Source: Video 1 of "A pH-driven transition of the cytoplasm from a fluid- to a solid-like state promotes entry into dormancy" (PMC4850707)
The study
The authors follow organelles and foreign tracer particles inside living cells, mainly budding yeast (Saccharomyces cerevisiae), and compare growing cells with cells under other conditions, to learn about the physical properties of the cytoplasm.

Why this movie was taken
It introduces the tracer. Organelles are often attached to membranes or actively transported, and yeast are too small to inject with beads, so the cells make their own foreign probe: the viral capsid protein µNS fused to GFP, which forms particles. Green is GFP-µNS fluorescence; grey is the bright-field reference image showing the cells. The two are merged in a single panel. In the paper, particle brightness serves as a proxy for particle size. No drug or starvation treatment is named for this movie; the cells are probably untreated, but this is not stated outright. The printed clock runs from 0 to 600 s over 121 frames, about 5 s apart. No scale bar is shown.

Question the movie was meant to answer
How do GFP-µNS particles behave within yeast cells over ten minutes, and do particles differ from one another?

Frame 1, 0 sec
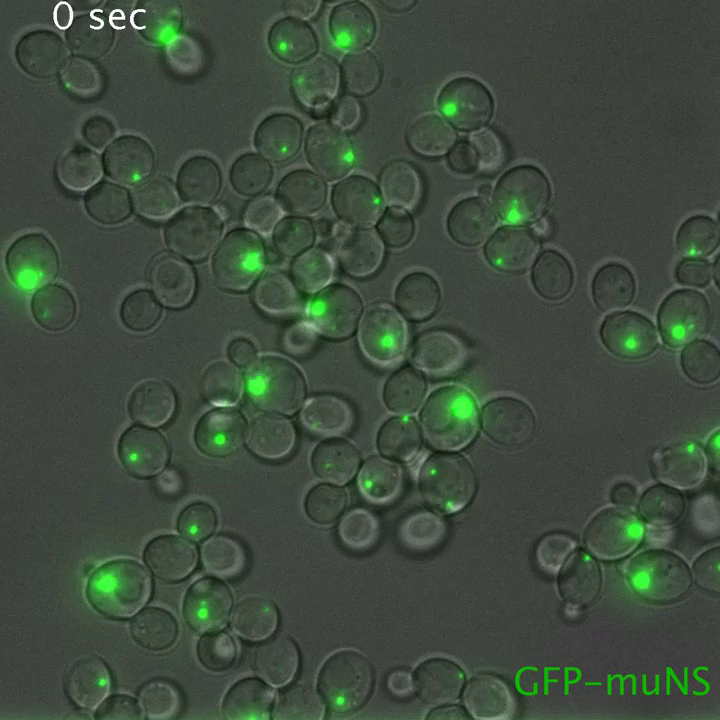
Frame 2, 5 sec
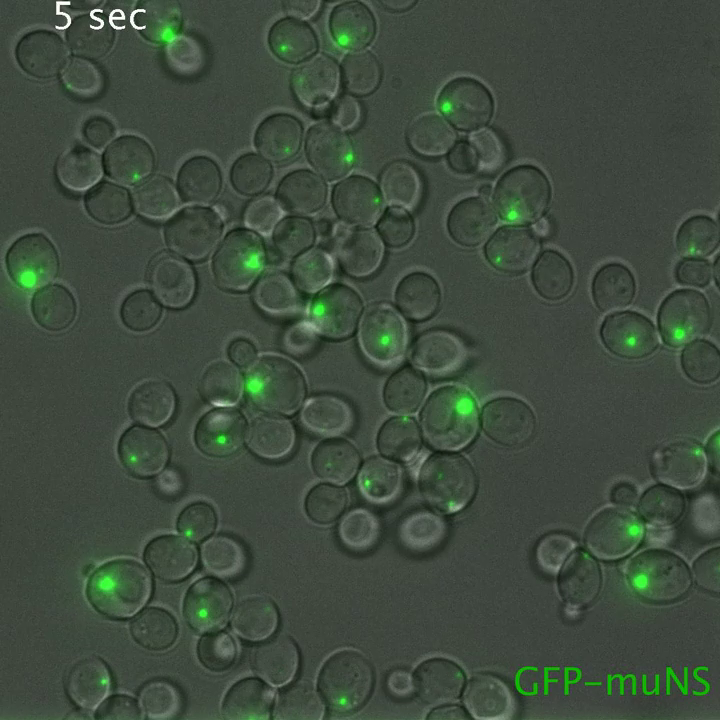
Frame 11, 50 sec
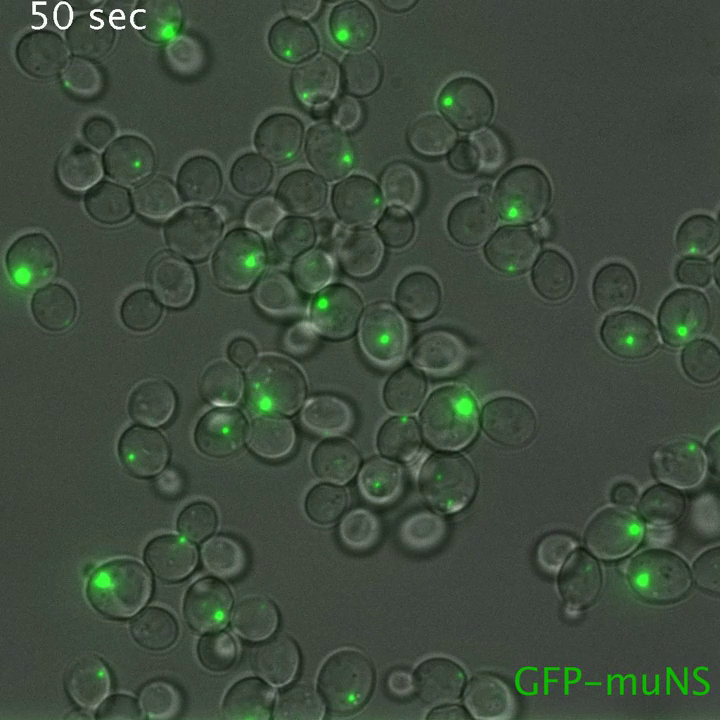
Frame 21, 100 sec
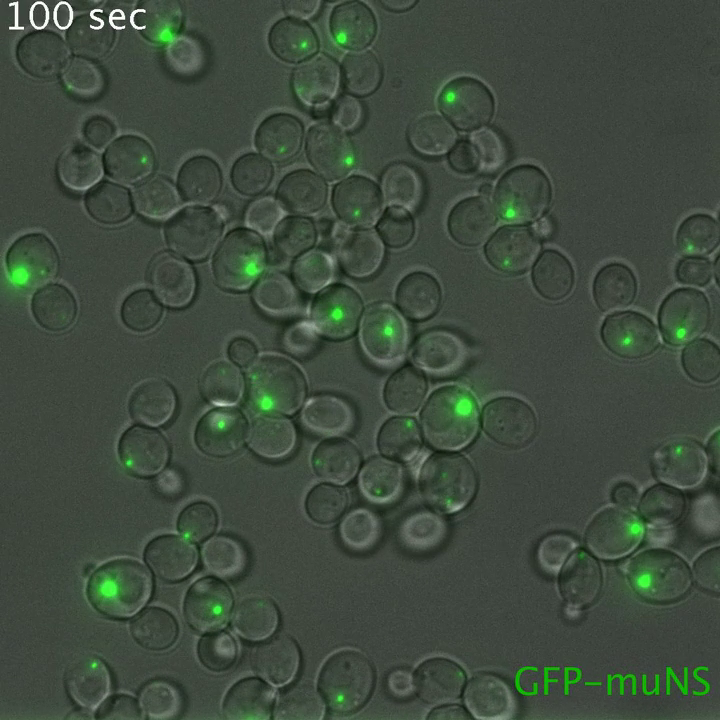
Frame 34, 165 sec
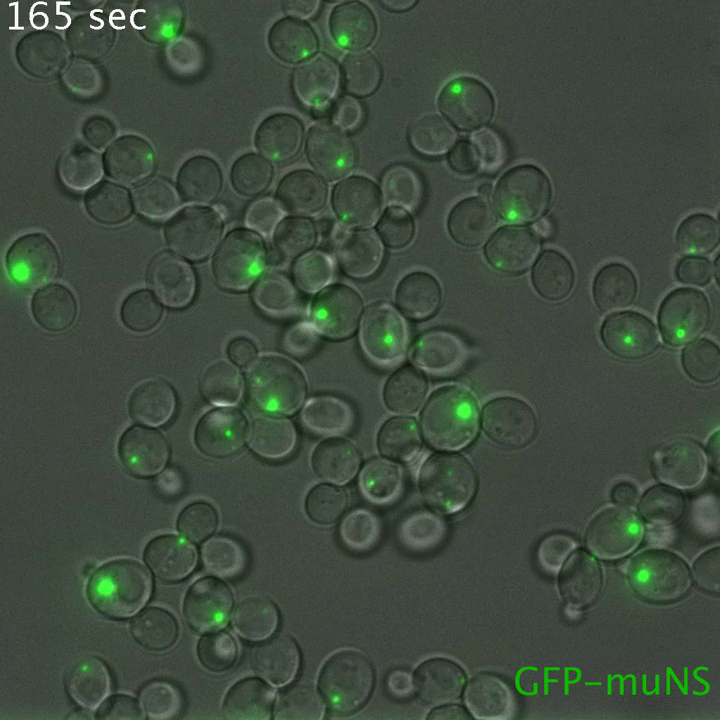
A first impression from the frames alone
A modest focus passes from a small cell into its larger neighbour after more than two minutes at their junction. Seen: the focus starts inside the small cell, reaches the junction by about 20 s, stays until about 165 s, then roams inside the larger cell from about 180 s to the end and does not return. Inference: this is passage through an open bud neck, from bud to mother, with the neck acting as a temporary trap for an inert object. The direction is notable because retention of aggregates in mothers is usually discussed, while backward movement from bud to mother is harder to catch. Overlap of the two cells in projection is the main alternative.

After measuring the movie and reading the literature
Tracer particle slips from bud into mother
In one pair of yeast cells, a foreign tracer particle starts in the small cell, is held up for over two and a half minutes at the junction and then wanders in the larger cell, most likely having passed through an open bud neck.

What cannot be tested comes first: this movie has no septin, membrane or z-resolved channel, so an open neck is inferred, and with one event the cause of the hold-up stays open.

Seen: one GFP-uNS particle in one cell pair, followed in 121 of 121 frames. It begins about 0.9 um inside the small cell, reaches the junction within 15-20 s, stays within 7 px of one point for 33 consecutive frames (to 165 s) and then roams the larger cell to 600 s. Only 7 of 121 frames lie clearly on the small-cell side, four of them during a step back at 90-105 s. Drift is negligible and frame-1 steps are ordinary. It is the only one of 29 long tracks seen to change cells, judged by eye on a map.

Inferred: passage from a late bud to its mother (about 78%). The junction dip, 12.9 grey levels, is close to four pairs taken as small bud and mother (4.3-12.3) and shallower than 13 of 14 other contacts (19-37), though one ordinary contact gives 9.2 and two of the four pairs were named by shape alone. No second outline is seen where overlap would need one, but stacks were sum-projected, so overlap keeps about 15%. Growth of the small cell (1.45 px) is fourth of 13 cells and proves little. Diffuse GFP does not show a shared cytoplasm, and a faint line at the junction leaves a late septum possible.

A missing test was run, and it went against my first account. In a simple simulation of free diffusion from the observed start, 8-28% of runs end in the mother, but at most 0.8% stay at the neck as long as this particle, and at most 0.5% do both. So arrival in the mother is ordinary while the hold-up is not free diffusion. The mean-squared displacement agrees: 0.043 um2 at the junction against 0.241 later. Yet 20% of 509 equal windows from other particles are as confined, so slow patches are common and a neck-specific trap is not shown. The fairly straight first 20 s and the latrunculin effect (Fig 2A) leave active transport possible.

The other uNS movies lack cell outlines and are too slow. The passages and figures read do not report the event. Two-way diffusive exchange is modelled in PMC4347614, and 61 filmed mitoses in PMC4635334 gave no biased return of aggregates. What is left as new is one filmed return of a foreign tracer with a long hold-up. Many budded pairs with a septin marker and z-resolved tracking would settle it.

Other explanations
(a) Overlap in projection, particle in the large cell throughout: about 15%. For: sum projection, 7 of 121 frames on the small-cell side. Against: the large cell would reach about 0.9 um beneath the small one without a visible second outline. (b) Separate cells with two particles swapping identity: about 3%. Against: one spot in every frame, no gap. (c) Other or undecided: about 4%. Mechanisms within passage, not resolved: free diffusion alone is disfavoured by the dwell; diffusion with patchy slow mobility is plausible, since 20% of 509 windows of 30 frames from other particles are as confined as this one; neck-specific tethering or tight fit is possible but n = 1; active retrograde transport about 10%: the first 20 s are a net 13.5 px run, second largest of 117 in this track and in the top 2% overall, and latrunculin lowers uNS MSD, mainly at lags above about 30 s (Fig 2A), but long hovering and recrossing follow. (d) Drift or display artefact: excluded.

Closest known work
Nearest opened: PMC4347614 (in part), a model of two-way mother-bud exchange of large particles by diffusion through the neck, including reverse transfer and recrossing; theory, mainly endogenous aggregates. PMC4635334 (in part): 61 mitoses filmed in hsp104 hsp42 double mutants, foci went mother to bud in 53, no biased bud-to-mother movement; cites Zhou 2011 (neck geometry) and Liu 2010 (retrograde actin transport). PMC4117435 (in part): passive diffusion called insufficient; retrograde movement counted as one route of clearing daughters. PMC9996311 (in part): uNS tracking in budding yeast, no neck passage in the passages returned. Liu 2010 and Zhou 2011 were not opened. Left as new: one filmed bud-to-mother passage of a foreign tracer with a long hold-up at the junction.

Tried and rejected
My earlier claim that passive motion predicts about one crossing among 29 particles is withdrawn: the number of connected pairs was not counted. Frame-1 offset rejected. Drift and repeated frames rejected. Diffuse GFP as a test of shared cytoplasm: small cell 11.0, large cell 13.1 (sd 1.8), other cells 9.0-11.5, background 8.9-10.3; does not show sharing, too weak to decide. No septum closure seen, junction dip steady from frame 46; earlier frames are spoilt by particle glare. Two look-alike crossings rejected. Free diffusion as full explanation of the dwell rejected within a simple constant-D, spherical model.

